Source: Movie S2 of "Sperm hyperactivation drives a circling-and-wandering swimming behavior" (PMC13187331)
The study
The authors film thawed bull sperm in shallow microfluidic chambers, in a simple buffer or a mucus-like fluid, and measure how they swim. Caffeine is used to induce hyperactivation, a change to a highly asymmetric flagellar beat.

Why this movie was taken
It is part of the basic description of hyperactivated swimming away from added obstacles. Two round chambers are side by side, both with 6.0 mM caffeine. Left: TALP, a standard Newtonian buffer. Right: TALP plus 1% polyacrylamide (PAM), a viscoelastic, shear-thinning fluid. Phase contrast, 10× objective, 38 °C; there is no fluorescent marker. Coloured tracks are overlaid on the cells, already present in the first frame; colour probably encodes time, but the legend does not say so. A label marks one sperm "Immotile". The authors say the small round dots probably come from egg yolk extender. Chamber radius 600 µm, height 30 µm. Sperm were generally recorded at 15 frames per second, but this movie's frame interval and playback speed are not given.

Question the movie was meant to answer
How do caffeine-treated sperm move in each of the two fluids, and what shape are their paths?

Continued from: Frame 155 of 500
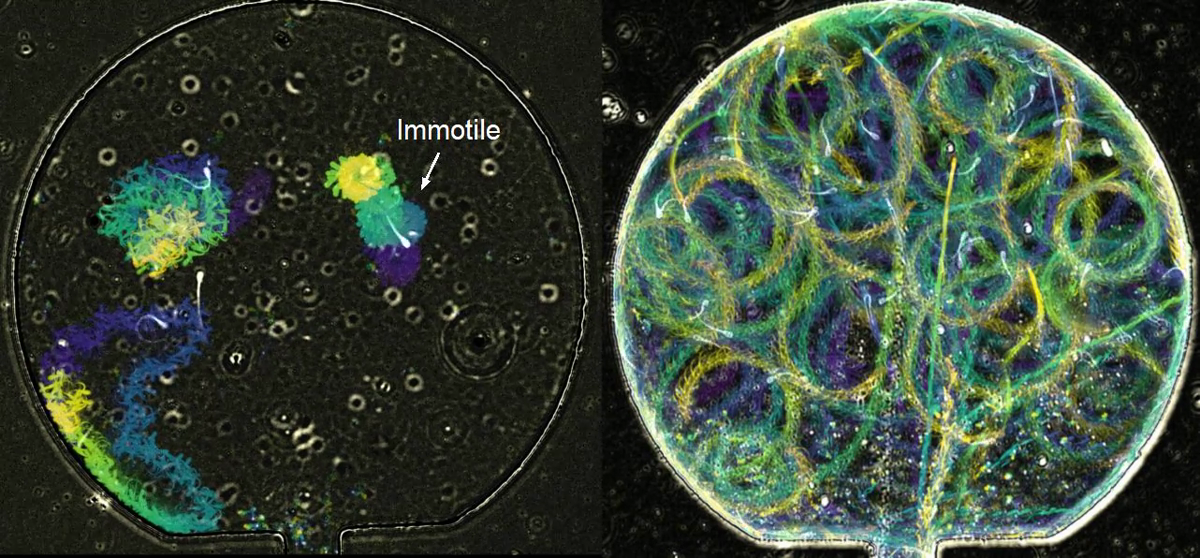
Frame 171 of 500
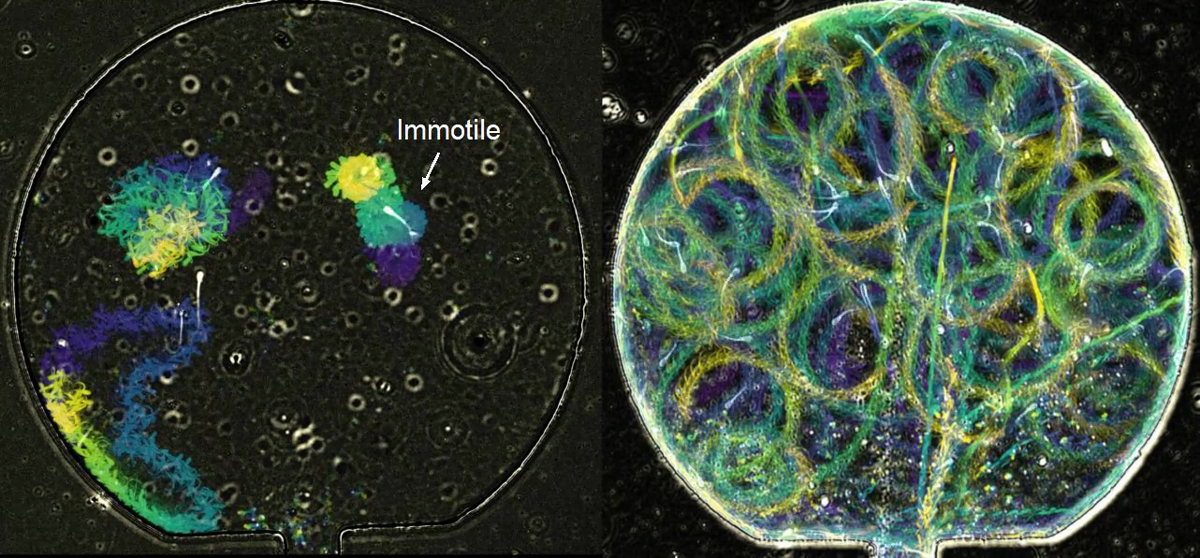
In TALP, the pivoting sperm keeps spinning with the same handedness: its head swings counterclockwise from lower right, through right and up, to upper left, about half a turn. With the previous interval it has completed roughly a full revolution with little displacement, so the dominant bend is probably renewed on the same side beat after beat. The cell that had left the wall opens its near-ring into an almost straight tail and ends up to a body length further inward. Extreme bending is therefore a phase of the beat, not a locked state. The hooking cell gains little.

In PAM, self-propelled runs continue past non-swimmers. Below the chamber's middle left, an active sperm crosses a stationary, straight-tailed cell and continues roughly one and a half body lengths, without visibly turning or dragging it. Further left, two sperm leave the loop junction in opposite directions, while another swings counterclockwise as it enters the lower-left loop, consistent with a shared turning bias. One nearby cell flexes its tail deeply yet barely advances, so beating alone does not guarantee progress.

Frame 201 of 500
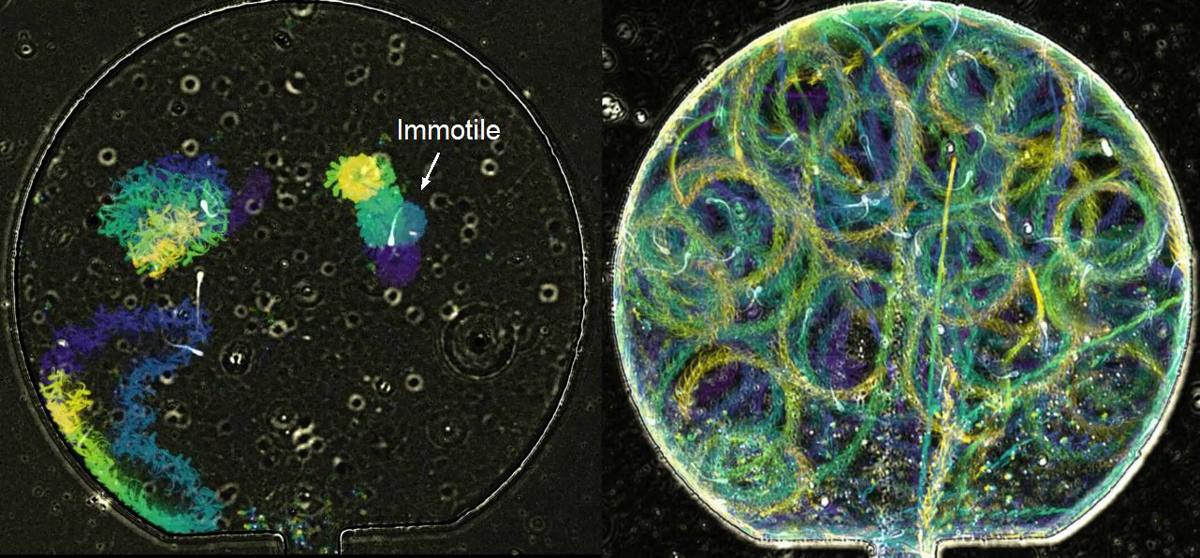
In PAM, joined sperm slow one another without stopping. Left of the chamber's middle, at least three sperm now have their heads at one spot, with most tails trailing behind and one or two splayed. The original pair has gained company, and the group stays together throughout, advancing about a body length while single cells cover about two. The heads are probably touching or stuck, so partly opposed thrusts cancel.

Free swimmers are unaffected. Near the upper-left edge, one sperm covers two or more body lengths while its course turns counterclockwise by roughly a quarter circle. Continued, that arc would close at about 220 µm, supporting a sustained turning bias as the source of the loops.

In TALP, the pivoting sperm completes about one and a third counterclockwise revolutions almost on the spot, so rotation is continuous, without reversal. The cell that left the wall reaches the innermost corner of its path and turns back toward the lower chamber, moving most of a body length, so its net course can change sharply. The hooking cell moves about a body length across its patch.

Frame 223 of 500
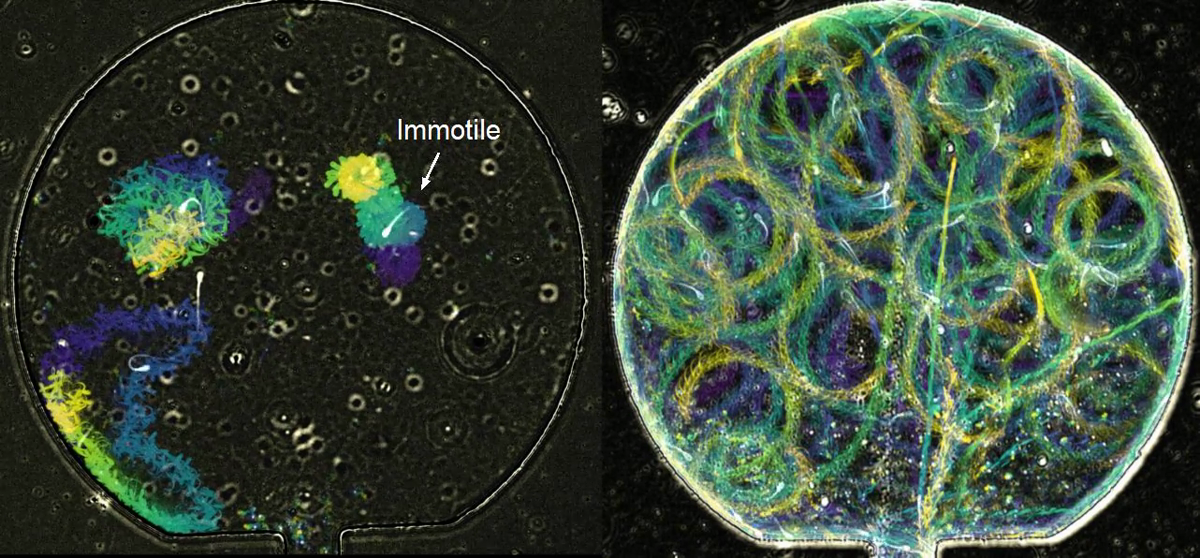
In PAM, forward thrust and a steady turning bias close a whole circle. The sperm that was arcing near the upper-left edge completes a full counterclockwise loop about 230 µm across, which it had been rounding since about frame 109. One sperm passes below the stationary bright particle, and another nearby swings from heading up to heading left; both turn counterclockwise while covering about one and a half to two body lengths. The joined group left of the chamber's middle stays together and advances most of a body length, its tails now trailing mostly to one side, about half as far as single cells. Better-aligned thrusts have not made it fast.

In TALP, even a beat that keeps turning the cell can carry it somewhere. The sperm that left the wall alternates deep curls to one side and then the other, yet ends more than a body length further along its track. The pivoting sperm completes about 0.9 of a counterclockwise revolution, still without reversal, at the site it reached around frame 110; it holds one site for many turns between moves. The hooking cell gains less than half a body length.

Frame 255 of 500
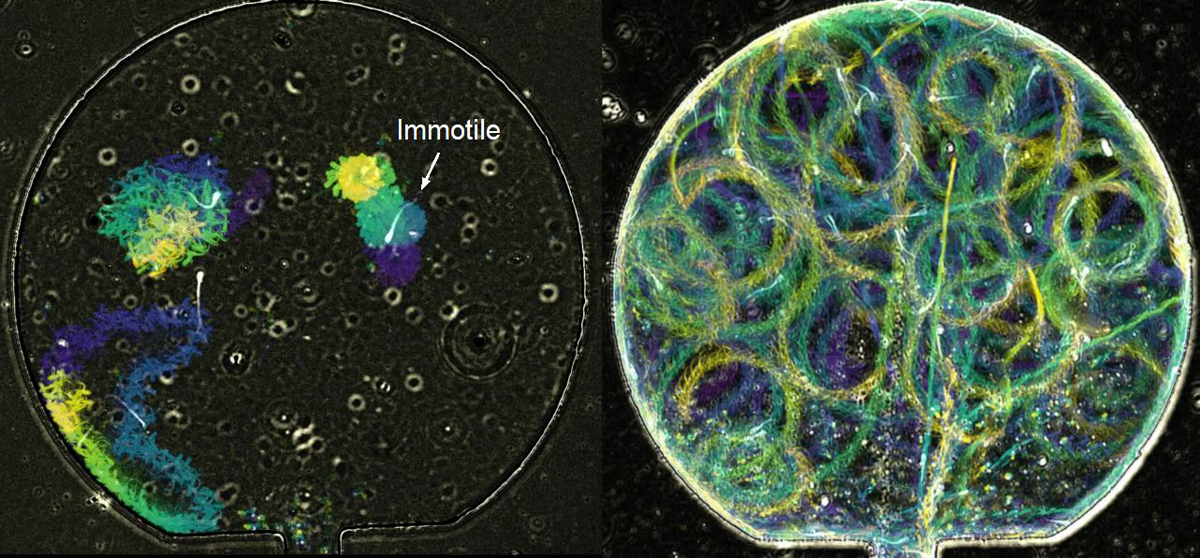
In PAM, physically joined sperm travel better once their thrusts align. The cluster left of the chamber's middle drew its tails largely to one side, behind the heads, and advances steadily by about one and a half body lengths before the tails splay again. Its course has swung from rightward to upward, the same counterclockwise sense as single cells. A single sperm that passes to the left of the stationary bright particle covers about two and a half body lengths over the same interval, curving gently counterclockwise. The group is therefore slower than that cell, probably because its flagella still partly oppose one another. Heads stuck together could explain the joint course without any help from the polymer's elasticity.

In TALP, the pivoting sperm completes about one counterclockwise revolution on the spot. The cell that left the wall alternates between hooked and straight tails, yet nets about one and a half body lengths further along its track, so its progress persists. The hooking cell gains less than a body length.

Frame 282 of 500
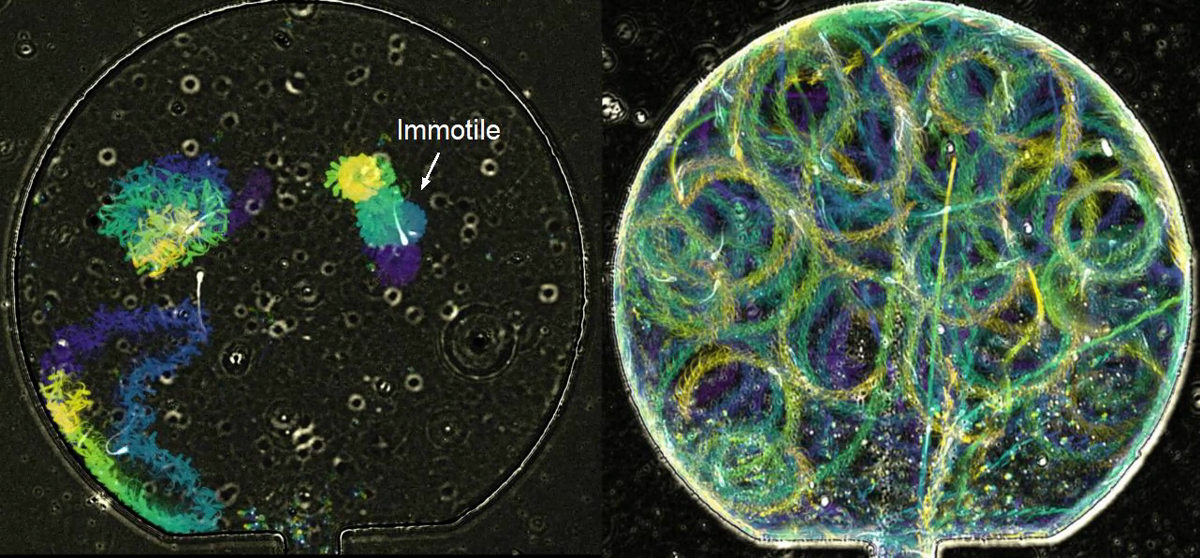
In PAM, contact between sperm can be lasting or brief. The joined group moves on upward by about a body length in the upper middle of the chamber. Midway, two single sperm swim in from opposite sides and press their heads to it, making a star of radiating tails; within about a dozen frames at least one has pulled away to the right, so any adhesion of these newcomers is weak.

Elsewhere, cells cross freely: below the stationary particle, one rounds the small loop counterclockwise while another arrives from the right. They overlap briefly, then continue up and left. On the right-hand loop, a sperm passes clockwise over the top, having gone most of the way round since about frame 180, so the usual counterclockwise bias is not universal; swimming near the opposite chamber face could reverse the apparent handedness.

In TALP, the pivoting sperm completes slightly more than one counterclockwise turn on the spot. The cell that left the wall alternates between curled and straight tails yet gains about another body length along its track, now nearing the wall again. The hooking cell shifts by roughly a body length or less.

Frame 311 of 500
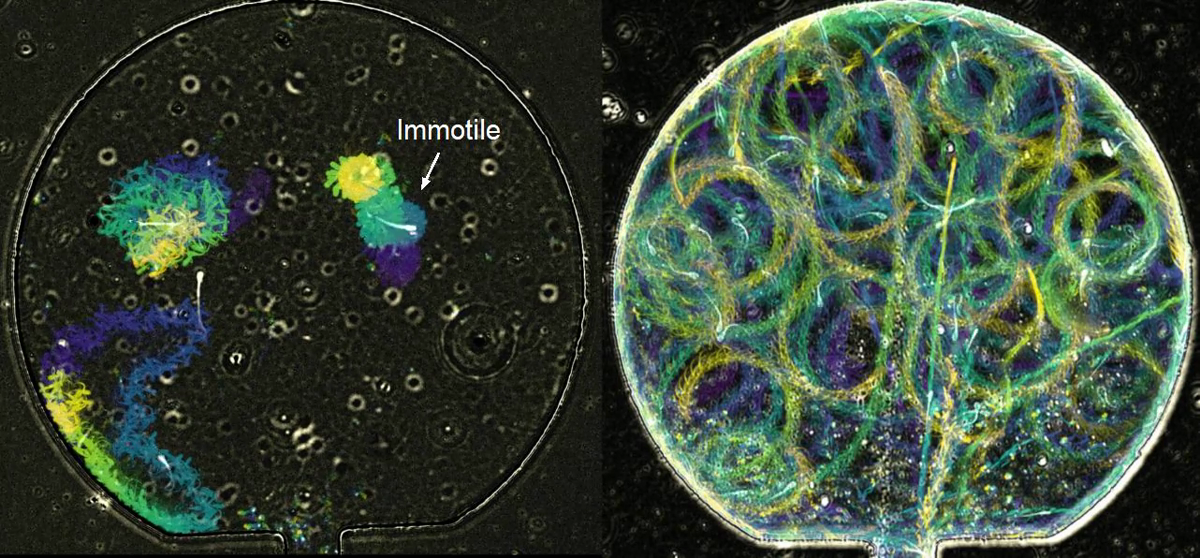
In PAM, contact between sperm proves reversible for some cells and lasting for others. From the upper-middle group, one sperm swims away into the upper-right loop and another turns downward and then right, both with tails still bending. The remaining joined cells continue upward by about a body length. That favours weak head adhesion or crowding over permanent clumping. At the left-hand loop junction, sperm that come close together separate again, one heading up and another down.

Freed of neighbours, cells trace arcs of about two body lengths or more. One near the chamber's middle turns from leftward to downward, and another climbs the right side of the upper-right loop, both counterclockwise. On the right-hand loop, the clockwise sperm closes a full circle about 195 µm across, so the opposite handedness is equally persistent.

In TALP, the pivoting sperm makes slightly more than one counterclockwise turn on the spot. The cell that left the wall curls and straightens repeatedly yet moves more than a body length further toward the lower wall, its progress now sustained over several intervals. The hooking cell also crosses its patch by more than a body length, so its reorientations cancel less this time.

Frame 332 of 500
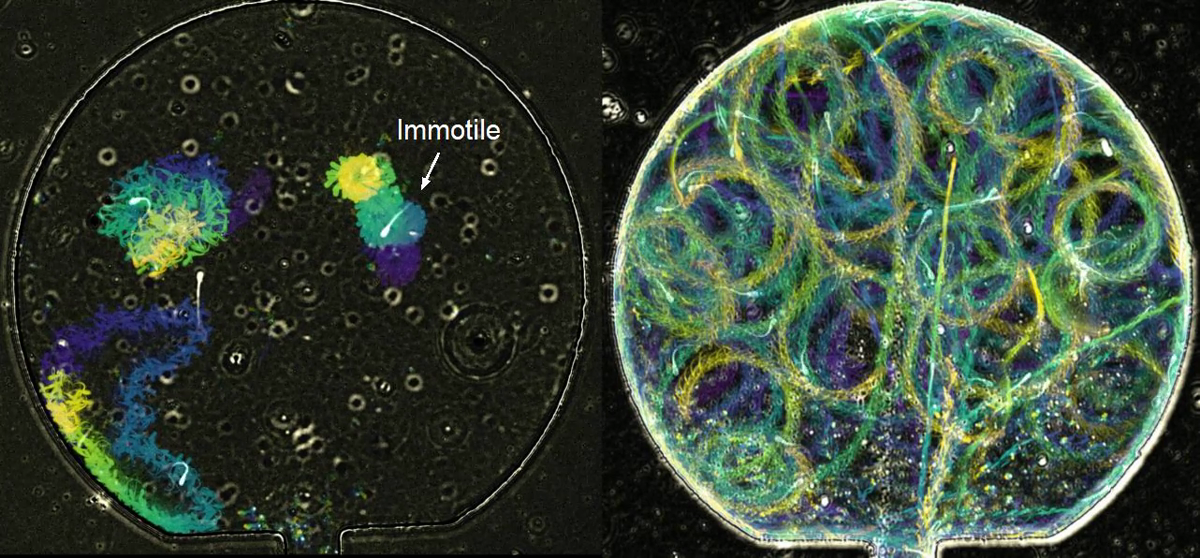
Hyperactivated sperm in PAM still turn quite strongly, but they advance as they turn, so rotation becomes an arc. In the upper-left part of the chamber, one cell swings from rightward to upward, about a quarter turn counterclockwise, while its head covers roughly one and a half body lengths. Just below, another runs rightward for about a body length before bending upward the same way. Over the same interval the pivoting TALP sperm turns counterclockwise by about two-thirds of a turn almost on the spot. Typical PAM circlers turn about 2° per frame while advancing about 5 µm; the pivoting cell turns about 12° per frame here with almost no advance. Whether the chambers share a frame rate is not stated.

At the left-hand junction, two PAM sperm with heads close together separate, one to the right and one down and left, again favouring weak or transient contact. Straight-tailed cells nearby stay put.

In TALP, the cell that left the wall still curls and straightens and gains about three-quarters of a body length, its usual pace of nearly 3 µm per frame. The hooking cell moves a similar distance across its patch.

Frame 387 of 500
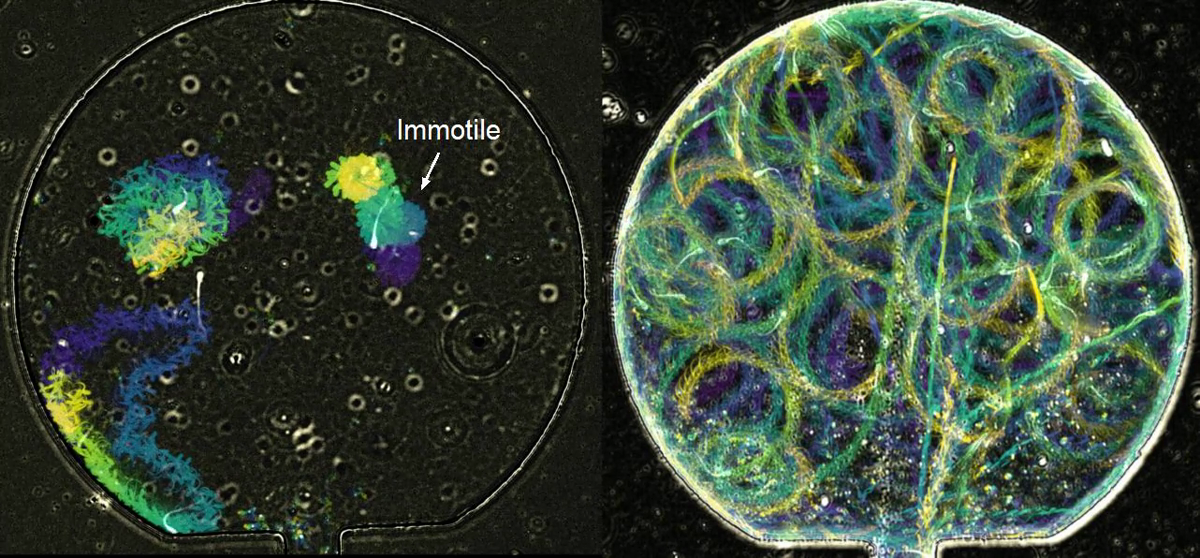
In PAM, sustained asymmetric thrust carries cells round whole circles. The sperm on the upper-left loop finishes a second counterclockwise lap, and one near the left edge closes a much tighter circle about 135 µm across, so the bias is stable for a given cell but its strength differs between cells. Another rises past the bright particle at the straight track's end and bends left, turning about a third of a circle over roughly four body lengths on a circle about 240 µm across. A second sperm comes away from a brief head-to-head contact and passes downward beside it, so their meeting diverts neither lastingly. Further right, several heads gather again, probably another temporary cluster.

In TALP, the wandering beat finally delivers a sperm to the chamber's boundary. The cell that left the wall makes uneven steps to the lower wall and ends against it, where its track turns to follow the wall. The hooking cell also crosses its patch by more than a body length. The pivoting cell makes about two counterclockwise revolutions, its site shifting by less than half a body length.

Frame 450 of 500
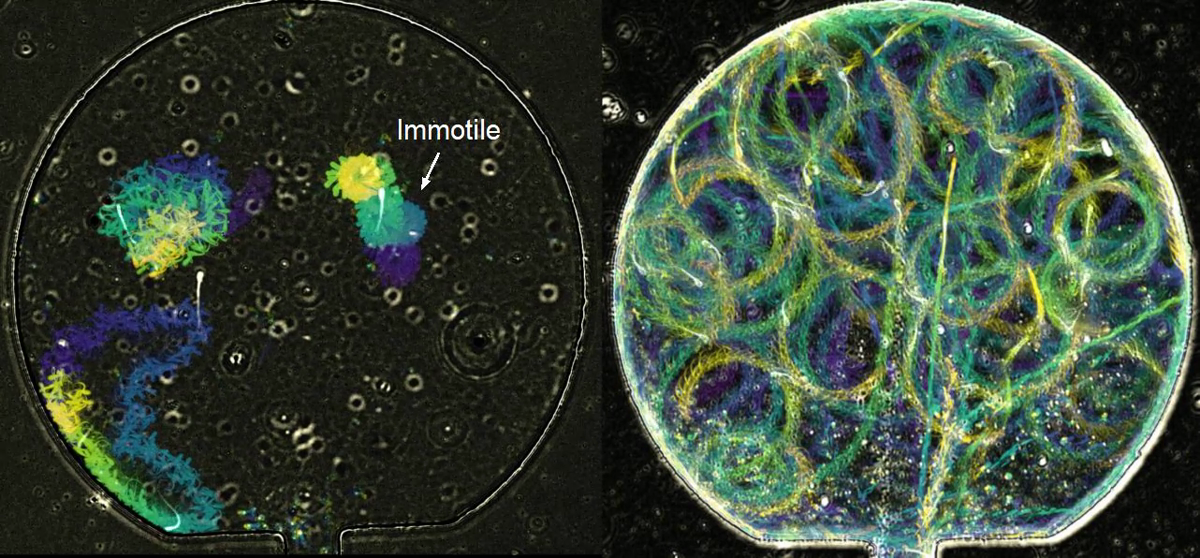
In PAM, persistent asymmetric thrust again turns into long arcs. One sperm descends past the bright particle that ends the straight track, swings rightward and then upward. It turns a little under a third of a circle counterclockwise over roughly four body lengths, on a circle about 270 µm across. A second cell rounds the top and left side of the small loop below, also counterclockwise, on a slightly tighter circle of about 220 µm. By contrast, the straight track has a live maker: a straight-tailed sperm advances steadily up it with almost no turning, so its beat is probably nearly symmetric or it rolls. At upper right, two sperm bring their heads together and then separate, one upward and one downward, again showing that contact there is transient.

In TALP, the hooking cell drifts more than one and a half body lengths to the left edge of its patch, its largest gain so far; successive reorientations evidently cancelled less. The cell at the lower wall curls to either side and straightens but hardly advances, so reaching the boundary does not by itself straighten its swimming. Its wall may be holding it through steric contact, although its track implies it later creeps along. The pivoting cell rotates about two and a half turns, its site again shifting by less than half a body length.

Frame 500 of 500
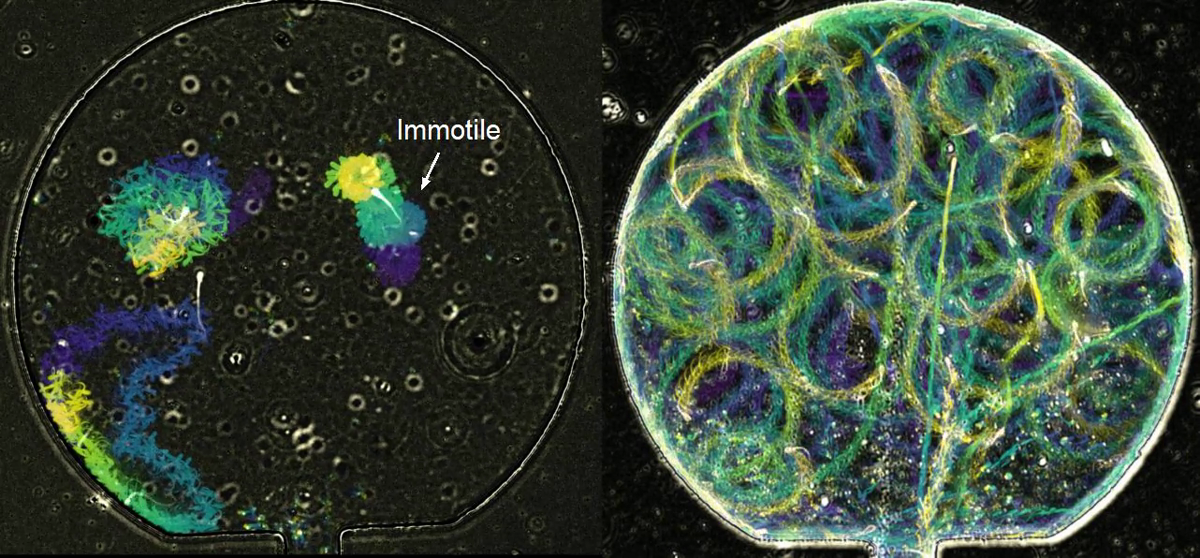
In PAM, persistent asymmetric thrust closes the movie with long counterclockwise arcs. One sperm rounds the lower right of the small loop, nearly completing a circle about 220 µm across, and another sweeps rightward then upward along its arc, covering about two and a half body lengths. Two more climb a nearby arc side by side for about two body lengths, so joint travel does occur; whether elastic coupling, head contact or crowding holds them together is unclear. The straight-tailed sperm ends beside the round particle, having swum over 500 µm since about frame 280 almost without turning.

In TALP, the pivoting sperm makes around two more revolutions nearly on the spot. The hooking cell returns to the middle of its patch, cancelling most of its last gain, so repeated reorientation keeps it local. The wall cell creeps by most of a body length along the boundary, as its track implied, still curling deeply.

Several PAM sperm finish at bright track ends, whereas TALP cells finish partway along theirs. The chambers' tracks therefore probably cover different time spans, which weakens my speed comparisons, but not the contrast between jagged turning or pivoting and broad circles.

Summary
Each flagellum's dynein-driven beat produces both thrust and turning, and the fluid appears to change their balance. In TALP, one sperm bent mainly to one side and pivoted counterclockwise throughout, about one turn per 27 frames with no reversal seen, holding a site for many turns and moving between sites in steps (largest about 60 µm, frames 77–120). Two others threw deep bends to both sides about equally. One of these stayed local, circulating within its patch. The other crept along the wall from frame 1, left it by frame 77, crossed the interior at nearly 3 µm per frame, returned to the wall by frame 387 and crept along it.

In PAM, flagella still bent, sometimes into deep hooks (frame 109), yet many sperm advanced at about 5 µm per frame along mostly counterclockwise arcs. Some closed full circles: one made two laps (frames 109–351), and one went round clockwise (frames 180–297). A few swam nearly straight. Two sperm joined head-to-head by about frame 29 kept together, gained members and travelled for some 300 frames more slowly than single cells. Straight-tailed cells that hardly moved, and neighbours swimming in opposite directions, argue against bulk flow.

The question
Caffeine-treated sperm in TALP mostly reorient: they pivot or jerk between hooked and straight postures, leaving compact tangled patches or one jagged, wandering path that leaves and rejoins the wall (frames 1, 77, 155, 282, 387). In PAM they swim forward with a sustained turning bias, along arcs and closed circles mostly about 190–290 µm across (frames 201, 223, 311, 387, 450, 500). The movie answers partly: the contrast in path shape is clear, but only three active TALP sperm are seen, against many in PAM. In other work viscoelastic fluid suppresses rolling, letting an asymmetric beat trace circles (PMC8387022); that probably applies, but rolling is not resolved here. There is no untreated control, timing is unknown and the tracks may cover different time spans, so true speed, beat frequency and the polymer's mechanism remain unresolved.

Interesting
First, about six in seven clearly curved PAM track segments turned counterclockwise; a clockwise minority persisted, and most of those cells looked dimmer, as if at another depth. Sperm may share an intrinsic chirality that appears reversed near the opposite face, or some may roll over. I am fairly sure of the bias, not its cause. Record focal depth and rolling at both surfaces, at higher frame rate.

Second, some PAM sperm stayed joined by their heads while others touched and left (frames 29–311). In other work, clustered bull sperm in viscoelastic fluid are not physically bound (PMC5466690), so weak head adhesion is likelier here than elastic coupling, though crowding is possible. I am confident they gather, unsure why. Vary sperm density, and compare PAM with a Newtonian fluid of matched viscosity, with and without treatments that reduce adhesion.

Third, TALP cells differed: the pivoting one bent to one side, the wandering ones to both. The pivoting cell, beside the "Immotile" label, may be weakly stuck to the surface, and the two-sided bends may be a true two-sided beat or one bend flipped by rolling. I am confident of the difference, unsure of its cause. Test with non-adhesive coatings and high-speed flagellar tracking.

